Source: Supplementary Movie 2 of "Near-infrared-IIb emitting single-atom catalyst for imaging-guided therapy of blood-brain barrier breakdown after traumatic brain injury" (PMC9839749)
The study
The authors make silver telluride quantum dots carrying single manganese atoms (Mn/QD SAC), which emit in the near infrared (peak about 1690 nm). They inject them into mice to image brain blood vessels and test them as scavengers of reactive oxygen species after a weight-drop injury to the right side of the head.

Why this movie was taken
It is the uninjured control for a matching movie of an injured mouse. A healthy, sham-treated BALB/c mouse, about 8 weeks old and under isoflurane, is imaged through the intact skull (no craniotomy). Recording starts as 200 µL of Mn/QD SAC (3.72 mg/mL) is injected into the tail vein. Single greyscale view of the head; brightness is dot fluorescence above 1500 nm, excited at 808 nm. Exposure is 150 ms; the frame interval and playback speed are not stated, and the frames shown carry no clock or scale bar.

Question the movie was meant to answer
After injection, when and where does the signal appear in the head, and how do the two sides of the brain compare over time?

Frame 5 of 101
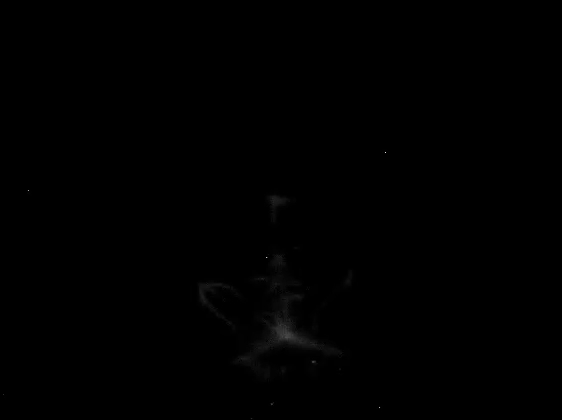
The system is the blood supply of a healthy mouse brain, seen from above through scalp and skull. Dots injected into the tail vein must pass through the right heart, lungs and left heart before the carotid and vertebral arteries carry them to the brain. Blood then crosses the capillaries and drains through cortical veins into the dural sinuses. Capillary endothelial cells, sealed by tight junctions and supported by pericytes and astrocyte endfeet, form the blood-brain barrier, which should hold the dots inside the vessels. This sham mouse therefore shows how an intact circulation fills, and how alike the hemispheres are, before comparison with a mouse injured on one side. Fluorescence reports where dots are, not their radical scavenging.

No vessel carries detectable dots in frames 1 to 3. In frame 4 the first traces mark a lateral vessel stem on each side of the brain and a short vessel beside the sinus confluence. Stems that lead the rest are probably arteries, perhaps middle cerebral branches. By frame 5 the strongest signal has moved to the confluence, with two arms resembling the transverse sinuses and a patchy midline resembling the superior sagittal sinus; these wide, shallow channels hold much blood and soon outshine the stems. The lateral vessels are more complete on one side. Cortex between vessels is dark, so no leakage is detectable yet.

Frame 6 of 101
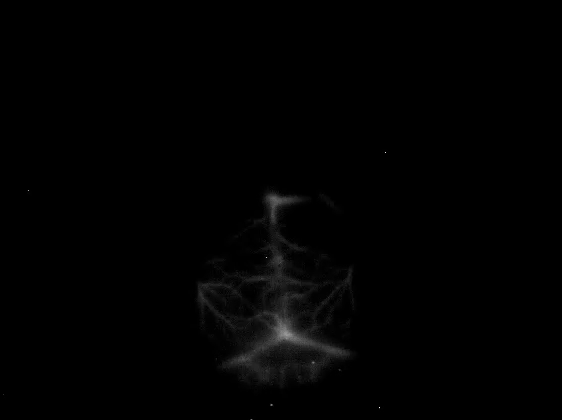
The bolus is now filling the brain's superficial drainage in earnest: within one frame interval the dot concentration in blood has risen several-fold, because fresh dots are arriving much faster than they are cleared. The superior sagittal sinus has become a continuous midline channel, running from its rostral end to the sinus confluence. Side branches, probably bridging cortical veins, now join it from both hemispheres, so dots have very likely crossed the cortical capillaries and are draining toward the midline. The vessels brighten almost together, so flow direction comes from anatomy rather than this movie.

The lateral vessels have now filled on both sides, so their earlier one-sidedness was largely a matter of faint signal or slight delay. They fan inward from a lateral point and could be middle cerebral artery branches, veins or scalp vessels. One transverse sinus remains brighter; unequal sinuses are common in healthy mice. The haze near the confluence probably reflects capillary blood and scattered light rather than leakage, since most intervening cortex stays dark.

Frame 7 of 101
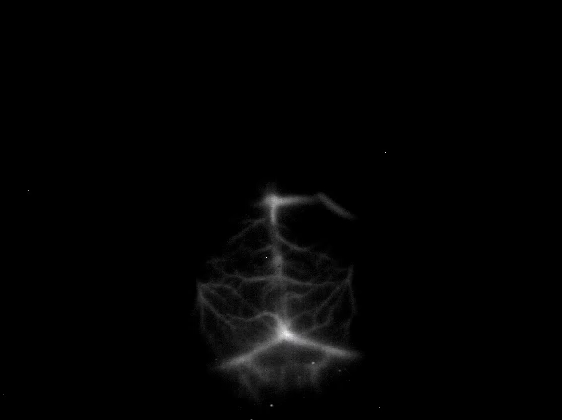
The bolus is now in a stronger venous phase: dot-rich blood that has crossed the capillaries is collecting in the drainage vessels. The confluence, both transverse sinuses and the rostral sagittal sinus gain the most signal, and a curved vein is now clearly traceable to the confluence from one hemisphere. The lateral stems, which led the filling, now gain only about a third while the transverse sinuses roughly double. That would suit arteries that filled earlier, perhaps middle cerebral branches. Their finer branches are still filling nearly as fast as the veins, so the supply side is far from complete.

At the rostral end of the sagittal sinus, near the olfactory bulbs, a vessel has filled far out to one side, with only a stub opposite. Its inner part is probably a rostral rhinal vein, which in mice joins this sinus and connects laterally with the superficial temporal vein (PMC4466257). This asymmetry in an uninjured mouse need not mean cortical injury.

A faint haze now lies between vessels in both hemispheres, and cerebellar vessels behind the transverse sinuses are brighter. Rising together with the vessels, the haze most likely reflects capillary blood and scattered light, not barrier leakage.

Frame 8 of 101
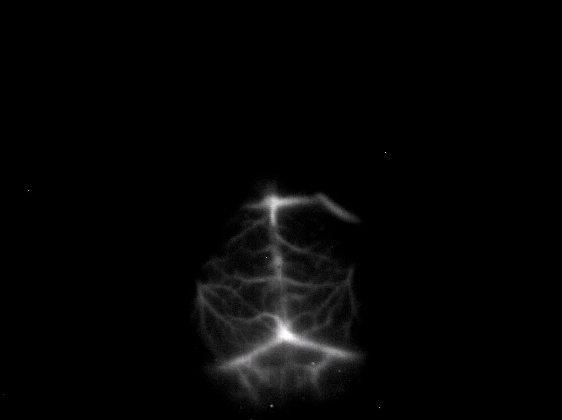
Dots are still arriving on the supply side as well as collecting in the drainage. The lateral stems and their branches brighten by a third to a half, much as the transverse sinuses and the curved vein do, so dot-rich blood is probably still entering the cortex while earlier blood drains out. Gains this similar do not separate arteries from veins at this step. The confluence is near display maximum, so its further rise may be understated.

The rostral stub now extends farther laterally, so part of the earlier one-sidedness was late or weak filling; the opposite vessel is still longer and brighter. The fainter transverse sinus also gains, leaving the two more alike. Behind them, paired cerebellar vessels, probably veins draining to these sinuses, stand out more clearly on both sides.

Cortex between vessels stays dim in both hemispheres, with no local patch suggesting barrier leakage, although this is too early to exclude slow leakage.

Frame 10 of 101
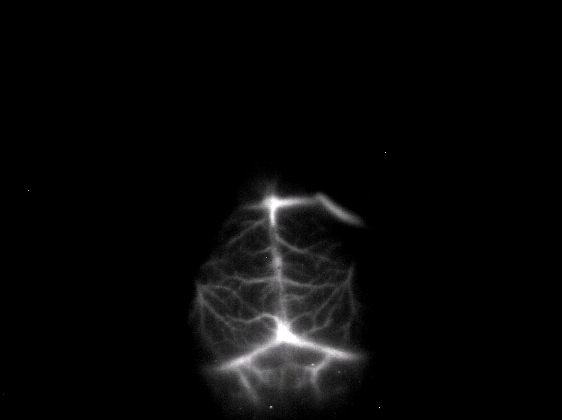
The intact vascular bed is still loading with dots on both its supply and drainage sides: veins, lateral fans and the haze between them all brighten in both hemispheres. Dot-rich blood is probably still arriving, perhaps with some recirculation. Several fan branches also appear continuous with vessels reaching the sagittal sinus or confluence; some may be veins, or arteries overlapping veins, so the fans probably mix both kinds of vessel.

The confluence and transverse sinuses still gain strongly, although the confluence is now saturated. The sagittal sinus just in front of it remains much dimmer, now a narrow line, so the confluence probably also receives dots from the curved vein and from deep veins via the straight sinus, which this view cannot resolve.

Fine cortical branches and the cerebellar veins are clearer on both sides. The haze rises roughly symmetrically without local patches, fitting dots retained in capillaries plus scattered light.

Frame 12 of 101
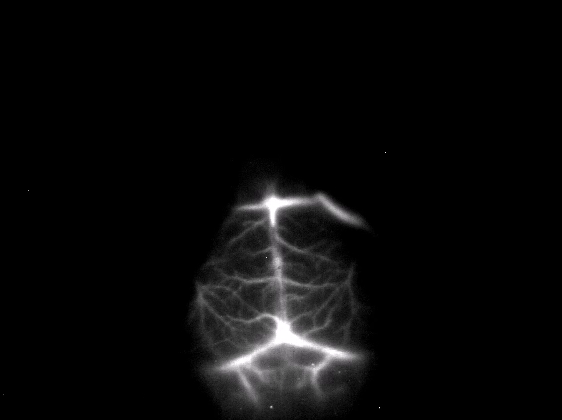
The circulation is returning to a drainage-weighted phase: large collecting vessels keep gaining dots while the finer bed has nearly stopped changing. The confluence, both transverse sinuses and the curved vein brighten, and the saturated zone at the confluence spreads outward along the sinuses. The lateral fans and the haze between vessels show little clear gain. The dot concentration entering the cortex is therefore probably near a plateau, while venous blood, which lags by the capillary transit time, is still catching up. This again leans toward at least some fan branches being arteries, but calibre and depth remain alternatives.

The clearest change is rostral, where the weaker side vessel of the sagittal sinus becomes a bright, continuous channel. Its late filling suggests slower or more diluted flow rather than a missing vessel, so the healthy left-right difference shrinks further, although the opposite vessel still reaches farther.

Fine cortical branches stay distinct in both hemispheres, and no diffuse patch grows around them, so the dots still appear confined to vessels.

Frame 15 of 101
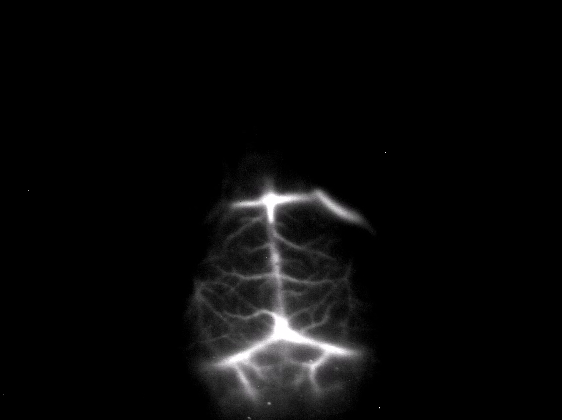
The first pass of the bolus is now leaving the supply side: blood entering the cortex probably carries fewer dots than before, while the largest veins still hold the dot-rich blood that entered earlier. The lateral fans fade by about a quarter in both hemispheres. The curved vein and the branches joining the sagittal sinus lose only about a tenth, the sagittal sinus barely changes, and the transverse sinuses stay at their height. This graded order, from lateral stems to sinuses, is the clearest support yet for many fan branches being arteries, probably middle cerebral. Because the loss is selective, and starts before a slight head shift, neither that movement nor uniform dimming explains it.

The weaker rostral side vessel runs the other way and gains about a third, so that territory still lags.

The haze between vessels also falls on both sides. Dots retained in capillaries would wash out this way, whereas leaked dots should linger, so this favours an intact barrier without excluding slow leakage. The similar timing of fading in both hemispheres suggests matched transit in this healthy brain.

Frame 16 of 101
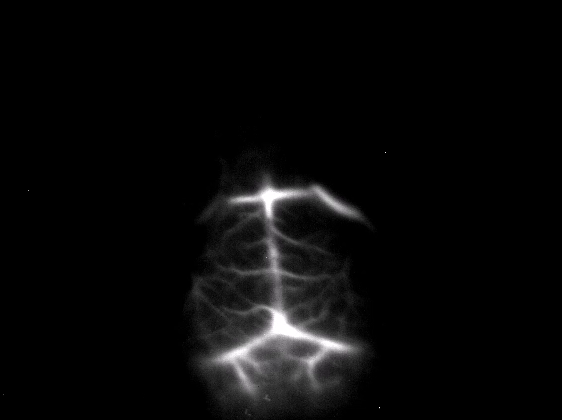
The first-pass washout continues while the whole head shifts rostrally and slightly toward the weaker rostral side, carrying every vessel with it. Nothing in this frame shows what moved the head. Movement during the exposure softens the fine cortical branches, but blur alone does not explain their dimming: averaged over whole patches of the lateral fans, the signal drops by about a fifth. The curved vein loses a little less, and the transverse sinuses only a few per cent. The supply side therefore still appears to be emptying ahead of the drainage. The confluence, transverse sinuses and rostral sinus still hold abundant dots, consistent with continued venous drainage.

On the weaker rostral side, a faint oblique vessel now stands out beyond the bright stub, roughly mirroring the strong vessel opposite. It probably belongs to the same rostral and orbital drainage, filled late by slow or dilute blood, so the healthy difference may lie more in filling than in anatomy. No local haze grows in either hemisphere, so leakage remains undetected.

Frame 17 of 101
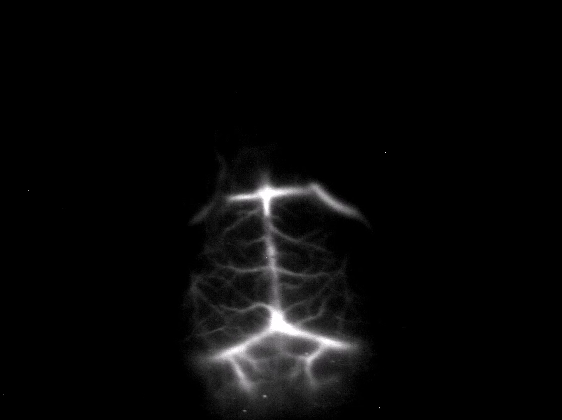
The brain continues to empty of its first dots while fine detail returns. The head has shifted a little further but is probably steadier during this exposure, so fine branches sharpen on both sides, including thin vessels in the caudolateral cortex. Sharper does not mean fuller: the lateral fans lose up to another fifth and the curved vein about a tenth, while the transverse and sagittal sinuses begin to follow with smaller losses. That order suits a supply side past its first-pass peak and veins that still hold much dot-rich blood.

The faint oblique vessel on the weaker rostral side is now clearer and brighter and reaches farther laterally, and a thin vessel runs rostrally from near it toward the snout. Both gain while the brain's vessels fade, so slow filling is the likelier explanation than the small head movement. Both probably belong to the orbital or facial venous network.

The haze between the sharpened vessels falls in both hemispheres, with no local patch suggesting leakage.

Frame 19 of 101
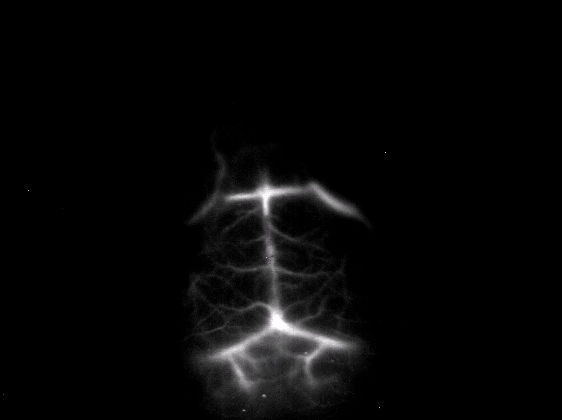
The washout is now plain in the brain's drainage: venous blood entering the sinuses probably carries fewer dots, as the first-pass peak moves on toward the jugular veins and is diluted in the rest of the circulation. The saturated core of the confluence shrinks, the transverse and sagittal sinuses dim by about 15%, and the lateral fans lose more signal, about a third, in both hemispheres. The fans peaked at about frame 12 and the transverse sinuses at about frame 14, which fits the expected artery-to-vein delay.

One territory runs late. On the weaker rostral side, the oblique vessel and the thin snout vessel brighten and now look continuous, while the brain's vessels fade. With the head almost still, this points to real, slow filling of an orbital or facial vein. In mice the superficial temporal vein begins near the inner corner of the eye (PMC4466257), which would fit this course.

The haze between cortical vessels falls on both sides and fine branches stand out against darker tissue, so dots are probably leaving with the blood rather than accumulating in the cortex.

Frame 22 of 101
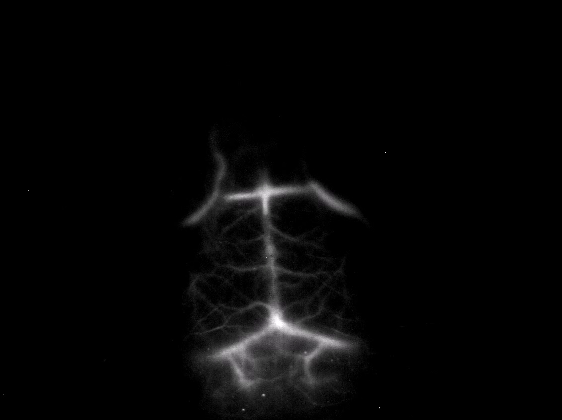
Venous washout continues and is now clearest in the large channels. The saturated core of the confluence shrinks further, and the transverse sinuses, curved vein and sagittal sinus all dim, so incoming venous blood probably carries progressively fewer dots. The lateral fans, already dim, change little, and some fine branches stay crisp or look slightly clearer. Arterial dot concentration may therefore be levelling off as the bolus mixes with the whole blood volume and recirculates, although sharper focus or less motion could produce the same clarity.

The late rostral territory moves the opposite way. Its oblique vessel and snout branch brighten steadily and extend, while the strong vessel opposite fades, so the two sides converge. Filling so far behind the brain's own veins fits slower extracranial blood, probably from the face or orbit, and suggests the early asymmetry was largely one of timing.

Cortex between vessels darkens further in most of both hemispheres. A faint diffuse glow beside the late vessel, at the rostral edge of that hemisphere, stops fading instead. It probably comes from the slow extracranial blood next to it.

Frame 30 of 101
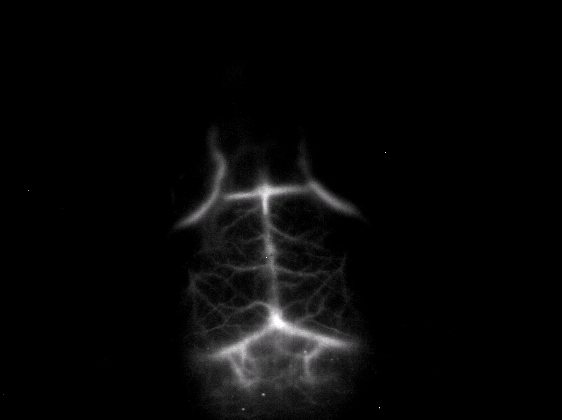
A second, weaker rise of dots reaches the brain, most likely blood recirculating after its first trip round the body. The lateral fans reached their minimum at about frame 21 and have since regained roughly half of that low signal; the curved vein and bridging branches regain about a third. The sinuses bottomed at about frame 24 and regain only about a tenth. Supply recovering before drainage repeats the first-pass order, which strengthens the arterial reading of many fan branches. Brighter illumination is unlikely, because the early rostral vessel stays flat and its stub opposite dims.

Slow extracranial filling is still clearly under way. The late oblique vessel and its snout branch brighten and extend, and a matching snout branch gradually appears on the opposite side. These vessels probably form paired facial or orbital drainage, so their early asymmetry was partly one of timing.

Diffuse signal rises around the cerebellum and neck on both sides, probably from slowly perfused muscle or deeper vessels. Haze between cortical vessels rises modestly with the vessels. A diffuse patch beside the late vessel roughly doubles, with little match opposite. Growing on that vessel's schedule, it is probably scalp or muscle blood and scattered light, though this view alone cannot exclude leakage.

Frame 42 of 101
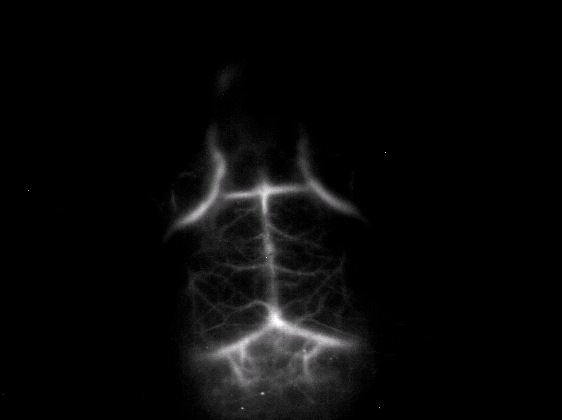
The brain's own circulation is now close to steady, while extracranial tissues of the face are still loading with dots. The confluence, the sinuses and most cortical branches hold nearly constant signal, with at most a slight dimming of the fine fans. Recirculating blood therefore probably brings dots in about as fast as drainage removes them.

The face changes gradually. The late oblique vessel brightens and extends farther laterally, now at least matching its opposite, and the second snout branch also fills. Thin arcs emerge around what is probably the eye beside the late vessel, with only a hint opposite, and a diffuse patch grows near the tip of the snout. These probably reflect slowly perfused eyelid, orbital and nasal beds, whose blood would drain into the facial or orbital veins; unequal depth or head tilt could explain their asymmetry.

Cortex between vessels stays dark over most of both hemispheres. The diffuse patch beside the late vessel has nearly stopped growing, although that vessel is still brightening. A plateau fits blood mixing in a slow extracranial bed better than steady leakage, but does not settle it. The growing snout signal lies outside the brain and says nothing about its barrier.

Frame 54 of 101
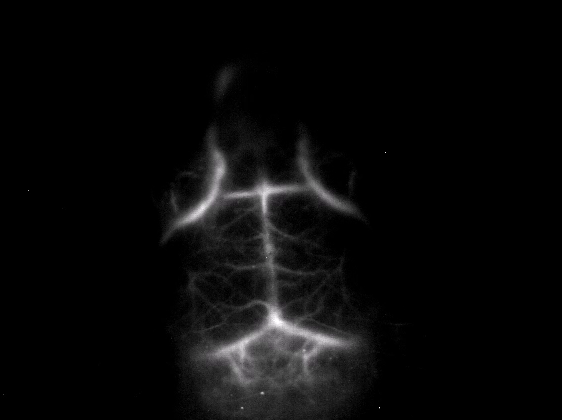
The brain's circulation holds near its mixed steady state while the face keeps loading slowly. The confluence, transverse sinuses and cerebellar veins keep almost the same signal, and the fine cortical fans soften or dim only slightly in both hemispheres, so recirculation probably still nearly balances drainage and clearance.

Around the eye opposite the late vessel, a thin arc that was only a hint now brightens gradually, roughly mirroring the first eye's arcs. Delayed filling of the eyelid or orbital bed therefore explains at least part of the asymmetry I attributed to depth or tilt. The late oblique vessel gains a little more and lengthens at its lateral end, and the snout-tip patch grows, both fitting slow perfusion of facial skin and nasal tissue.

Cortex between vessels gains no local signal on either side. With dots now circulating well beyond the first pass, this modestly strengthens the case for an intact barrier, within this view's sensitivity.

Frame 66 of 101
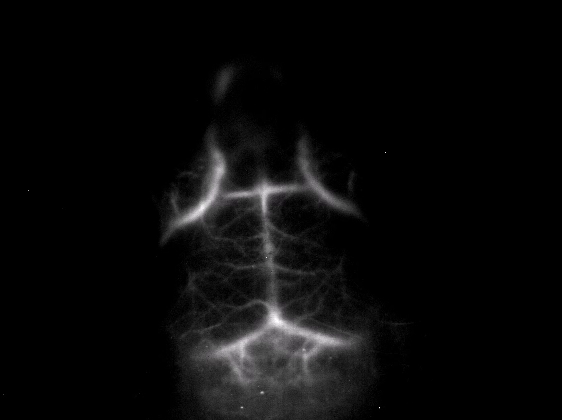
The brain's main drainage stays near its mixed steady state, while a slower, fine set of vessels fills over the head. The confluence and sinuses hold almost constant signal, so recirculation probably still nearly balances removal. Meanwhile a thin curved vessel gradually emerges from beside the late oblique vessel and runs toward the midline, and a fainter arc appears in the opposite rostral region. Thin caudolateral threads also fill on both sides, reaching past the brain's outline, and on the side opposite the late vessel a fine vessel emerges toward the ear. Their late filling and position suggest scalp, ear or skull vessels overlying the cortex at their inner ends, although slow cortical veins or less masking haze could also explain those over the brain.

Diffuse signal rises slightly around the neck, softening the contrast of the cerebellar veins, as slowly perfused muscle would do. Around the late eye, the fine arcs become a little clearer, and the opposite side of the snout tip begins to fill.

The new signal over the cortex is thread-like, and tissue around it changes little. That fits dots inside slow vessels, not leakage, in either hemisphere.

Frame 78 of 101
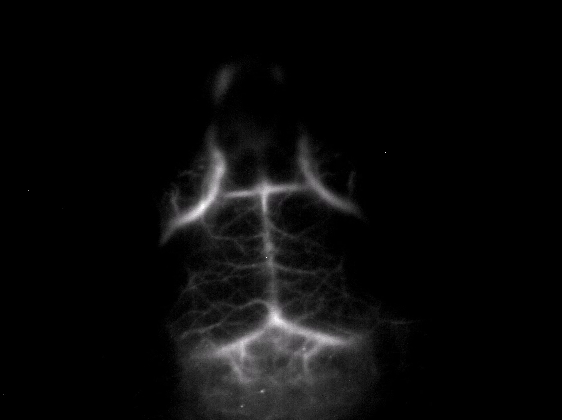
The late, fine network is spreading across the head while the brain's main drainage stays near its mixed steady state. The confluence and sinuses barely change. The curved vessel beside the late oblique vein becomes sharper and more continuous, and thin branches in the caudolateral region of the same side brighten gradually. On the other side, the rostral arc and a fine caudolateral mesh also become clearer, and this web now seems to approach a thin vessel lying beyond the brain's outline, toward the ear. That spread favours slowly perfused scalp or skull vessels, so late signal over the hemispheres should not be read as purely cortical. Slow cortical veins or isoflurane-induced dilation remain possible.

The snout fills on its second side, where a faint patch emerges opposite the first, so that asymmetry was also partly timing.

The new signal stays thread-like, with dark tissue between vessels in both hemispheres, so there is still no detectable leakage.

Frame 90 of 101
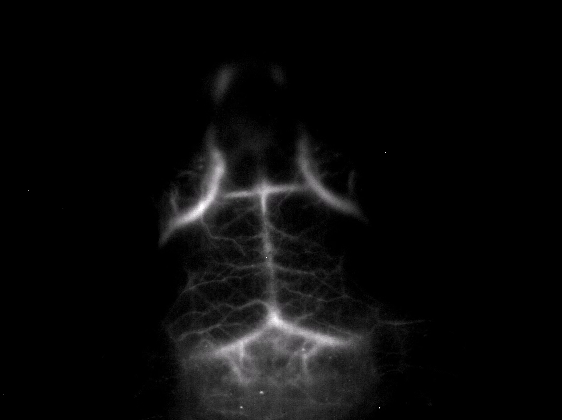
The late, fine network over the head is joining into continuous routes while the brain's main drainage stays near its mixed steady state. Opposite the late oblique vein, a thin vessel gradually emerges from near the sagittal sinus. It runs caudolaterally past the brain's outline to the vessel near the ear, which lengthens and gains faint branches below it. A vessel crossing that boundary is most likely in the scalp or ear, which strengthens the extracranial reading, although overlap with a cortical vein could mimic part of the path. On the other side, the curved vessel and the caudolateral branches also sharpen.

Some diagonal branches in the mesh fade as the new vessel appears, so blood in early- and late-filling vessels is still equalising, and reduced haze may also aid clarity. The confluence and sinuses barely change. Faint threads appear over the neck, probably in slowly perfused skin or muscle.

The added signal follows vessels and tissue between them stays dark in both hemispheres, so leakage remains undetected.

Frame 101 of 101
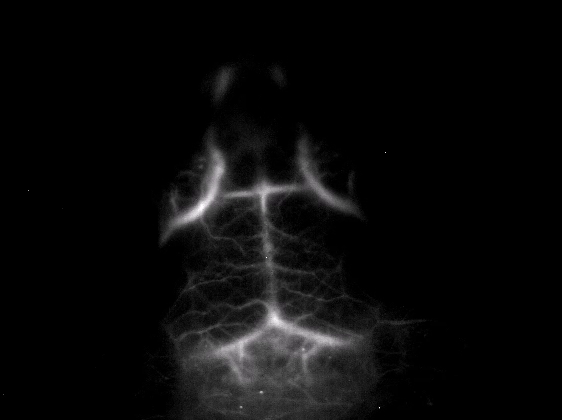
The skin and ear circulation is still filling slowly at the end of the recording, while the brain's main drainage stays near its mixed steady state. Thin branches below the vessel near the ear become more distinct, and faint threads now appear beyond the head's outline on the opposite side. Fine vessels also sharpen across the neck. Their position outside the brain's outline supports slow extracranial perfusion, probably of skin, ear and superficial muscle, although less surrounding haze may help reveal them. The confluence, sinuses and paired oblique veins change little, and the fine cortical network at most dims slightly, so recirculation probably still nearly replaces the dots being removed.

Across the movie, both hemispheres filled and washed out on similar schedules, with fan regions peaking within about one frame of each other, and the largest side-to-side delays lay in rostral and facial vessels. Tissue between cortical vessels ends dark over most of both hemispheres, as an intact barrier would predict. The exception is the diffuse patch beside the late oblique vessel, still much brighter than its opposite; it has not grown lately and is probably extracranial, but slow or slight leakage could escape this view.

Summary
In this healthy mouse, dots injected into the tail vein pass through the heart and lungs, and arteries then carry them to the brain. Blood crosses cortical capillaries and drains into the dural sinuses. The movie gives no times, so I use frames. The first traces, in frame 4, marked a lateral vessel stem on each side and a spot by the sinus confluence. The stems' fans, probably largely middle cerebral arteries, peaked at about frame 12 and fell first; the transverse sinuses peaked at about frame 14 and were clearly dimmer by frame 19. A weaker second rise followed, from about frame 21 in the fans and frame 24 in the sinuses, as recirculating blood would produce. The main drainage then nearly held steady. Slower beds kept filling: facial and orbital vessels from about frame 16, then fine vessels over the head, ear and neck from about frames 54–66. Tissue between cortical vessels stayed mostly dark, as endothelial tight junctions retaining the dots would predict.

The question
The movie answers this partly. Signal reached the head in frame 4, at both lateral stems and beside the confluence; by frame 5 the confluence was brightest. The two fan regions reached half their peak within a fraction of a frame of each other, peaked within one frame, and washed out on similar schedules. Early differences in the transverse sinuses shrank, whereas the largest delays were rostral and facial. One lasting asymmetry overlies the brain: a diffuse patch beside the late rostral vessel grew over frames 22–36, then levelled off, and stayed far brighter than its opposite. It is probably extracranial blood, but it shows that one-sided haze can occur without injury. Onset in seconds is unknown, the confluence saturated, and overlying vessels obscure cortex. One mouse gives no range of normal asymmetry, and slow leakage remains possible.

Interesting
First, late vessels cross the brain's outline toward the ear (from about frame 54, joined to a vessel over cortex by frame 90), so late signal over cortex is probably partly scalp blood. I am fairly confident. Reflecting the scalp, or depth-resolved angiography, would test this, and the rostral patch too. It matters because injured scalp could mimic brain leakage.

Second, one oblique rostral vein filled with the brain's veins (frame 10), whereas its partner filled late, together with a snout branch (frame 19). In mice the rostral rhinal veins leave the skull through a frontal foramen to join the superficial temporal vein, and blood may flow either way in these valveless links (PMC4466257). Perhaps the first received brain outflow and the second mainly facial blood. This is speculative, since head posture or vein compression could also delay filling. Faster imaging or Doppler, repeated after repositioning and in more mice, would show flow direction.

Third, the lateral fans led the sinuses in arrival, peak, fall and second rise, by about two to three frames at the peak and the trough. This could offer a measure of artery-to-vein transit through cortex. My confidence is moderate to good, because overlapping veins and saturation still confuse the reading. Timed, unsaturated recordings with arteries identified independently, under altered carbon dioxide, would test whether the delay tracks blood flow.

